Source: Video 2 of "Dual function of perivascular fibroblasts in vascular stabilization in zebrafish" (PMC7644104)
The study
The authors examine cells that sit around the intersegmental vessels (ISVs) of the zebrafish trunk, using live imaging, cell tracing, cell ablation and collagen mutants. Two cell types are of interest: collagen-expressing perivascular fibroblasts and pericytes.

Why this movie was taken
It is part of the cell-tracing work on perivascular cells at the stage when pericytes start to appear on ISVs. A living, anaesthetised pdgfrb:Gal4FF; UAS:NTR-mCherry; col1a2:GFP embryo was filmed by confocal microscopy (z-stacks) from 54 to 73 hours post fertilization, one time point every 6 min. Red (mCherry) is the pericyte reporter; green (GFP) is a fibroblast reporter. Both lines are mosaic, so not every cell of a type is labelled. No drug treatment is described. Panels from left to right appear to be merge, red alone and green alone. The arrow follows one traced cell; an arrowhead is also added by the authors. The printed clock is hh:mm from the start of filming. Scale bar 25 µm.

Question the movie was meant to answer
What happens to the marked cell over time, in its shape, position and red and green signal?

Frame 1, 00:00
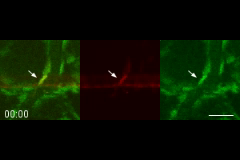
Intersegmental vessels (ISVs) are thin endothelial tubes that carry blood between the somites, and at this stage they are acquiring a supporting coat. Perivascular fibroblasts, which in zebrafish come largely from the sclerotome, lie along them and deposit collagen and other matrix that helps stabilise the wall. Pericytes sit closer, within the basement membrane, and depend on Pdgfrb signalling from endothelial PDGF-B. The movie asks whether a cell with fibroblast character can become a pericyte, by following one cell as pericytes start to appear.

At 54 hpf the marked cell already carries both reporters: col1a2:GFP and pdgfrb-driven mCherry coincide in a slender segment about 15 µm long, with a faint mCherry tail below. GFP continues up the same track with much weaker mCherry, so a process of this cell or a second fibroblast could lie there. A second row of elongated GFP cells runs only about 13 µm away across a dark channel, so the two rows probably line opposite sides of one ISV, although the endothelium is unlabelled. Missing mCherry does not prove absent pdgfrb, as labelling is mosaic. The continuous mCherry line at the base is probably hypochord or floor plate; the same Gal4 driver type labels both (PMC9042226). Double labelling suggests an intermediate identity, but pdgfrb-low mesenchyme around ISVs is normal before pericytes are specified (PMC8537713), both reporters are long-lived, and projection overlap remains possible.

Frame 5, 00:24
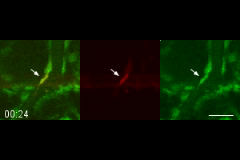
The marked cell stays anchored along its presumed ISV and keeps both reporters: over 24 minutes the col1a2:GFP and mCherry remain coincident in the same slender segment. Its slight displacement is shared by the cell on the opposite side of the vessel, so it reflects drift of the embryo and not migration.

The clearest change is in shape. The GFP-rich, mCherry-poor region just above has become more compact, and a narrow waist now separates it from the double-labelled segment. This favours two abutting cells, a fibroblast above and the marked cell below, though one cell with a thicker body and a thinner process could look the same.

The marked cell has two fine processes at its lower end. The long tail was already there at 00:00 and keeps its length. A second, curved mCherry strand joins the base to a small separate spot at about 00:12, then thins until only the spot is clear at 00:24, so that spot is probably a process tip.

The midline mCherry line fades while the cell's mCherry holds, too fast for loss of a stable protein and probably a focal shift. No identity switch is evident yet.

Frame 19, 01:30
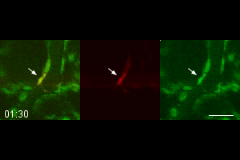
The marked cell is remodelling its processes while its body stays put, as a perivascular cell probing its surroundings would. Over 66 minutes its lower end becomes thicker and more compact, and the tail that ran down along the presumed vessel shortens and dims to a faint thread. Meanwhile the small mCherry spot below the cell lengthens, and by 01:30 a fine strand again joins it to the base, giving a forked end. Since a strand linked the two at 00:12 as well, this is probably one existing process thickening and extending by actin-driven protrusion, while the other arm withdraws.

The fibroblast-like region above smooths into a spindle, losing its bulge. Its mCherry remains weaker than the marked cell's, and the sharp step between them still favours two abutting cells. Both reporters persist in the marked cell. Its mCherry has risen by about a fifth since the start while GFP is unchanged, too small a difference to call a switch in identity. Its small shift is again largely shared by its neighbours.

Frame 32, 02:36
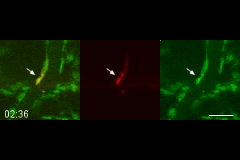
The marked cell keeps its body in place on the presumed ISV while it appears to explore the space beyond its lower end with a fine process. By 01:42 a continuous mCherry strand joins the cell to the former isolated spot, supporting the earlier reading of a process over an unrelated fragment. The strand's tip then turns from sideways to downward, becomes beaded, and by 02:00 reaches the GFP-positive cells below, about 12 µm from the body. It flattens and hooks there through 02:24. By 02:36 its farthest part is gone and the link is barely visible, leaving one spot that carries mCherry and faint GFP.

This sequence suggests extension, reorientation and partial withdrawal, probably by actin and microtubule turnover, perhaps while sensing matrix or PDGF cues. The final loss could partly be a focal shift.

The body shortens little and retains both reporters, so the cell is dynamic at its edge but shows no migration or identity change. The fibroblast-like region above stays mCherry-poor.

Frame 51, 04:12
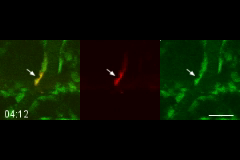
The clearest event is a division in a nearby fibroblast-reporter cell. A col1a2:GFP cell below and to one side of the marked cell rounds into a sphere about 10 µm across by 02:54, and by 03:06 two smaller round cells sit in its place. This sequence fits mitotic rounding and cytokinesis. The pair then become fainter and less distinct, probably as the daughters flatten and spread or leave the best focus. Col1a2-expressing cells here are therefore still proliferating, although this one is not clearly on an ISV.

The marked cell does not divide. It stays on its presumed ISV, and its upper part narrows to a thin bent neck beside the mCherry-poor cell while the lower end stays thicker. The distal remnant shrinks to a faint speck, consistent with continued withdrawal of the process. Its mCherry gains slightly here, but the rise has been steady: the body is now about one and a half times as bright as at 00:00, with GFP unchanged and the midline mCherry dimmer. The gain is therefore not a general brightening. It fits increasing pdgfrb-reporter output, although a Gal4 reporter still accumulating protein could give the same slope.

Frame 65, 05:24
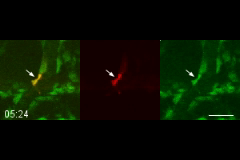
The marked cell is reorganising its shape in place, with no sign of crawling along its presumed ISV. Its small displacement is again shared by the cell on the opposite side of the vessel. The body becomes dumbbell-like: a thicker upper knob meets the fibroblast-like cell, a thin waist follows, and the lower end broadens into a blunt fork by 05:12–05:24. Cytoplasm is probably being redistributed as protrusions start at that end.

The distal mCherry spot persists, and a faint strand again links it to the body from about 04:48. The process therefore probably thinned below easy detection and was not withdrawn as fully as I suggested earlier, although focus could also make it reappear. A second faint mCherry strand appears from about 04:54 on the other side of the base, where the tail lay in the first hour, so the cell seems to be sending a process along that route again.

The fibroblast-like region above ends more bluntly and stays mCherry-poor, so the sharp boundary still favours two abutting cells. The marked cell's GFP is steady while its mCherry climbs a further tenth or so, continuing the slow rise. It is still double-labelled, with no completed change in identity.

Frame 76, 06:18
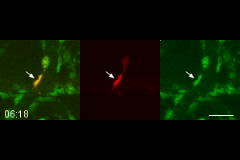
The fibroblast-like cell above the marked cell is rounding up, probably to enter mitosis. It stays wedge-shaped until about 05:42, shortens by 05:54, and by 06:18 is a compact ovoid about 8 by 13 µm. Loss of adhesion and cortical actomyosin tension would produce this, as in the fibroblast that divided earlier. No division is visible yet, so simple retraction or early death remains possible.

As its lower end pulls up, a gap opens and the marked cell does not follow, which strongly supports two separate cells. A thin, beaded mCherry strand spans the gap by 06:18. It could be the marked cell's process or a retraction fibre. The rounding cell's weak mCherry also becomes clearer as its cytoplasm thickens, so it too has pdgfrb reporter activity at a low level.

The marked cell stays in place, losing its blunt fork as it slims, while fine mCherry threads persist or reappear below it. It remains double-labelled.

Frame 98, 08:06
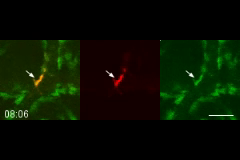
The rounded fibroblast-like cell above the marked cell has divided, confirming that it was entering mitosis and was neither retracting nor dying. At 06:24, one interval after the ovoid, two round cells about 8 µm long lie end to end along the presumed ISV, separated by a dark cleft, so it divided along the vessel axis. The daughters then dim and separate as they elongate, probably by flattening back onto the vessel. Both keep col1a2:GFP and weak mCherry, and the lower one closes most of the gap to the marked cell. A small mCherry-rich spot persists at that junction, perhaps the tip of the marked cell's process touching the daughter, although it could belong to the daughter. From 06:54 a faint GFP wisp a few micrometres long comes and goes beside the lower daughter's base, pointing across the channel, probably an exploring protrusion.

The marked cell neither divides nor migrates. It slims, and its two fine mCherry threads below diverge, the outer one lengthening by about 07:30. Between 07:48 and 08:06 it puts out a short side branch of roughly 5 µm from its base, making a V. Its balance shifts modestly toward mCherry, but GFP clearly persists and thinning could contribute, so a change in identity remains unproven.

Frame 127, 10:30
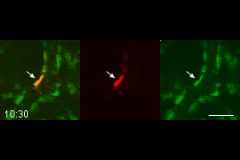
The marked cell consolidates its shape on the presumed ISV while its reporter balance tilts further toward pdgfrb-driven mCherry. The side branch is gone by 08:30, so it was a brief protrusion, and the body thickens into a compact rod with a broader lower end. mCherry is now about 2.4 times its starting brightness, while col1a2:GFP stays within about a tenth of where it began. This would fit rising pdgfrb-reporter output, although a thicker cell or a Gal4 reporter still accumulating protein could contribute. From about 09:00 the brightest parts of the body reach the top of the display range, so a further rise there would be hard to see. GFP is retained, so fibroblast identity has not clearly been lost.

The outer thread below the cell fades by about 09:06; the inner one persists, and by 10:30 its tip spot is brighter and linked to the base, suggesting a maintained process.

The two daughters above stay elongated along the vessel with weak mCherry. The bright junction spot disperses by 08:54, while mCherry remains within the lower daughter, so it more likely belonged to that daughter than to the marked cell. At 10:18 a thin GFP thread spans from the lower daughter's base to the cell on the opposite side of the channel, then is clear only near that cell's tail, so either could own it.

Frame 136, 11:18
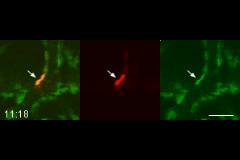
The marked cell holds its place on the presumed ISV while reshaping slightly. Its compact rod gains a shallow waist between two thicker ends, and a very faint mCherry thread appears beside that waist at about 10:42–11:00, possibly a brief lateral protrusion. The lower process reads as a continuous strand to its tip at 11:00, supporting a real connection to the body, then fades by 11:18. Both reporters persist without a clear further shift toward mCherry, so the earlier tilt has not progressed to loss of fibroblast reporter.

Above it, the two daughters lengthen and narrow, and the cleft between them becomes hard to see by 11:18, as expected if they are spreading back along the vessel. Their mCherry remains weak.

Among the fibroblasts below, a GFP-positive band roughly 10 µm long joins two cells between 11:00 and 11:12. It could be a fast protrusion, but the neighbouring vessel-associated cell and its fine tail dim simultaneously, so a focal shift is at least as likely.

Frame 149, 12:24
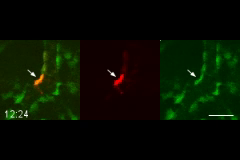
A fine thread again crosses the channel between the lower daughter fibroblast and the cell on the opposite side, while the marked cell stays in place on its presumed ISV. It carries mainly col1a2:GFP, arcs roughly 10 µm from about 11:54, and persists unevenly to 12:24. The same arc was complete for a moment at 10:18, so this is probably a thin standing process seen intermittently and not a new one. Which cell owns it, and whether contact is made, is unproven. If the channel is the vessel, the thread runs over its wall. The pinch between the two daughters reappears, so they remain distinct cells with weak mCherry.

The marked cell's lower end bends outward into a boot shape by 12:24. Its mCherry thread again runs from the base to a terminal spot at an almost unchanged position, supporting a maintained process. A separate faint mCherry patch appears about 12:12 farther down, near the route of the early tail; its owner is unclear. Faint mCherry also stays beside the waist. Both reporters persist without a clear further shift.

The GFP band among the fibroblasts thins by 11:36 and is gone by 11:54. Another GFP cell on the far side of the vessel and the deep mCherry haze fall over a similar period, so a focal change explains it better than a protrusion.

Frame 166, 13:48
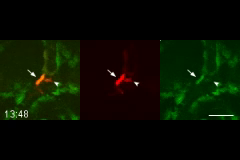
The marked cell now reaches sideways across its presumed ISV, its clearest protrusion so far. Through 13:18 only faint, branching mCherry lies beside its waist. The authors' arrowhead appears at 13:24 over a thin strand; by 13:36 the strand is continuous, and by 13:48 it is a solid limb about 10 µm long, pointing at the cell on the opposite side of the channel. That direction suits a pericyte beginning to embrace the vessel, though the endothelium is unlabelled. The precursor suggests a thin process thickened as cytoplasm entered it, probably driven by actin. Focus shifts from 13:30, when the GFP band among the fibroblasts returns, but a similar focus at about 11:12 showed no limb, so the growth is real.

The limb carries mCherry but little detectable GFP. The body's GFP dips by about a fifth while mCherry holds, which could be falling col1a2 reporter or partly the focal change. The lower process persists and the body has not migrated. Farther down, the separate mCherry patch lengthens into a strand toward the base.

The arc from the lower daughter fibroblast now reads continuously to the opposite cell and carries some mCherry. Farther below, a GFP-positive cell is a sphere about 9 µm across from 12:36 to 12:54, then abruptly two-lobed and 13 µm long at 13:00, so it probably divides.

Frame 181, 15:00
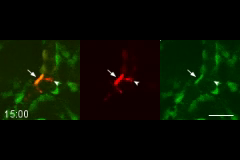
The marked cell is maintaining its sideways limb, so this is a stable process and not a passing focal effect. It is still about 10 µm long at 15:00, having persisted for over an hour with little net growth, and it stays bright after the focus has returned to its earlier state. mCherry concentrates in its middle and outer part from 14:36, probably as cytoplasm moves into it. With the lower process also retained, the cell has a compact body with two long arms, a pericyte-like form, although fibroblasts can branch too.

The body's GFP recovers part of its dip at 13:48 but settles about a tenth below its level before the limb appeared, while the steadier GFP fibroblasts below do not fall. The dip was therefore partly focal, and a slow decline in col1a2 reporter is possible. The limb's lack of GFP may simply reflect thinness and a dimmer reporter.

The daughter fibroblasts shorten and thicken, widening the gap between them, while the lower daughter's arc fades, leaving its link unproven. Below, the GFP bridge between two fibroblasts fades from 14:24 together with the deeper signal elsewhere, so it is a focal change and not a retraction. The faint mCherry strand beyond the marked cell's base strengthens into a beaded line, but its owner is unclear.

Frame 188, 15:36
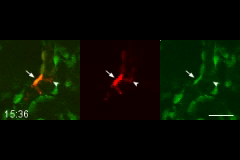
The marked cell keeps the span of its sideways limb but holds less cytoplasm in it. The limb still reaches about 10 µm, yet its mCherry-rich middle dims sharply by 15:06 and falls to less than half by 15:36, staying patchy while the body remains bright. This fits cytoplasm draining back toward the body along a process that stays in place, possibly a prelude to withdrawal, though the limb tilting out of focus could look similar. The lower process runs more continuously to its terminal spot, so the two-armed form is retained without migration. Both reporters persist in the body.

The lower daughter fibroblast slims and lengthens until its GFP meets the marked cell, reversing its earlier thickening, while its mCherry stays lower. The faint arc across the channel is visible again at times, and weak mCherry along it by 15:36 leaves its owner uncertain.

A GFP-positive cell off to the side, beyond the opposite row, probably divides. It rounds and brightens into a body about 10 by 8 µm by 15:12, is still round at 15:18, and at 15:24 has split into a brighter piece and a dimmer one beside it. The dimmer piece then fades, probably as that daughter spreads or leaves the imaged depth.

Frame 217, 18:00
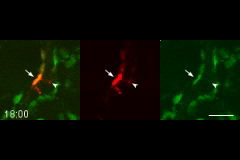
The marked cell keeps its sideways limb as a thin, maintained process while its lower arm thickens. By 16:24 the limb has slimmed to a thread, yet it still spans about 10 µm. It brightens at 17:00, when deeper cells also come into view, so focus helps there, and at 18:00 it is faint but ends in an mCherry spot. That weakens my suggestion that draining was a prelude to withdrawal. The lower process gains mCherry and width from about 15:54 and becomes a solid arm, so cytoplasm may be shared unequally between arms. The body becomes a stouter, mCherry-bright rod without migrating, and GFP remains in it, so the cell has a pericyte-like shape without losing its fibroblast reporter.

At 16:54–17:00 a beaded mCherry strand joins the lower arm to the faint mCherry patch farther down, so the patch could be a far process of the marked cell, although overlap with another cell is possible.

In the daughter fibroblasts above, mCherry strengthens while GFP does not. This includes the upper daughter, which does not touch the marked cell, so overlap with its tip cannot be the whole explanation, and rising or accumulating pdgfrb reporter is likely. The arc across the channel disappears, while weak mCherry stays at the tail of the opposite cell and so probably belongs there.

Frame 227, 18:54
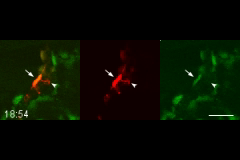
The marked cell refills its sideways limb, so this arm is maintained and not being withdrawn. Its mCherry becomes continuous by 18:12 and two to three times stronger by 18:30, while its reach stays near 10 µm. The outer part then looks doubled or looped, perhaps a flattened or forked end. Cytoplasm flowing back along the existing process would explain this. The deeper fibroblasts stay dim throughout, so the focal change seen at 17:00 is not the cause. The lower arm keeps its tip and has a broader root.

A thin mCherry strand rises from the cell's upper end by 18:54, while GFP in the lower daughter fibroblast becomes a dim patch. Overlap with the marked cell's process may add to the mCherry I placed in that daughter, but the upper daughter holds its raised mCherry out of reach, so reporter is probably rising in both. Below, the faint mCherry strand condenses into a bright, ring-like cluster. It sits where the cell's tail ended in the first hour, so it could be a process end gripping the vessel, but debris or another cell remains possible.

After almost 19 hours, the marked cell has become a branched, mCherry-rich, pericyte-like cell without dividing or clearly migrating. Its GFP persists at about two-thirds of its starting level, which supports a fibroblast link but could be long-lived protein.

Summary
Perivascular fibroblasts lie along intersegmental vessels and supply matrix, while pericytes wrap the endothelium and depend on Pdgfrb signalling. The marked cell carried col1a2:GFP and pdgfrb-driven mCherry from 00:00, stretched along one side of a dark channel, about 10 µm wide, that is presumably the vessel (the endothelium is unlabelled). From the start it had two fine processes at its lower end, which it extended, withdrew and rebuilt; one reached about 12 µm by 02:00 and ended as a thick arm. Its mCherry rose steadily, to about 1.5 times by 04:12 and 2.4 times by 10:30. The mCherry-poor fibroblast above it rounded by 06:18 and had divided at 06:24, its daughters spreading back along the vessel. Another fibroblast divided near 03:06, and two more probably did at 13:00 and 15:24. From 13:24–13:48 the marked cell sent a limb of about 10 µm across the channel, which lasted to the end, thinning around 16:24 and refilling from 18:12. At 18:54 the cell was a stout, mCherry-rich body with long processes, still GFP-positive, and had neither divided nor clearly migrated.

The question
Partly answered. The marked cell stays in place, changes from a slender spindle (00:00) to a compact rod (10:30), then gains a lasting process across the presumed vessel (13:48, 18:54). Its mCherry more than doubles while GFP changes little for ten hours, then falls to about two-thirds, with the last drop partly focal. This fits a col1a2-reporter cell acquiring pericyte-like shape and stronger pdgfrb reporter. However, it was already double-labelled at 00:00, so the movie does not show pdgfrb reporter switching on in an mCherry-negative fibroblast. Stable proteins, Gal4-driven accumulation, a body near the top of the display range after 09:00, and recurrent focal shifts limit the intensity reading. Without an endothelial label or a later pericyte marker, vessel wrapping and final identity remain unproven.

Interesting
1. The fibroblast above the marked cell divided along the vessel axis (06:18–06:24), and both daughters stayed there. On-vessel proliferation may help extend perivascular coverage. I am confident of the division but not of its role. Adding nuclear and endothelial labels, then tracing both daughters for days, would test it.

2. The limb kept its span for five hours while its mCherry content fell and recovered. The fall at 15:06 and the refilling at 18:12–18:54 did not coincide with the focal shifts that affected other cells, so cytoplasm may shuttle along a process anchored across the vessel wall. I am fairly sure the limb persists, less sure of the shuttling. Membrane and F-actin reporters with an endothelial label and finer z-sampling would separate flow from focus.

3. The daughters above also gained mCherry after about 15:00. In the upper one, clear of the marked cell, it rose by roughly half without a matching rise in GFP, though it stayed well below the marked cell. Neighbouring fibroblasts could be raising pdgfrb expression at different rates, but accumulating reporter could explain it; confidence is moderate for the rise and low for the cause. A short-lived pdgfrb reporter, or in situ hybridisation at set times, would test this.

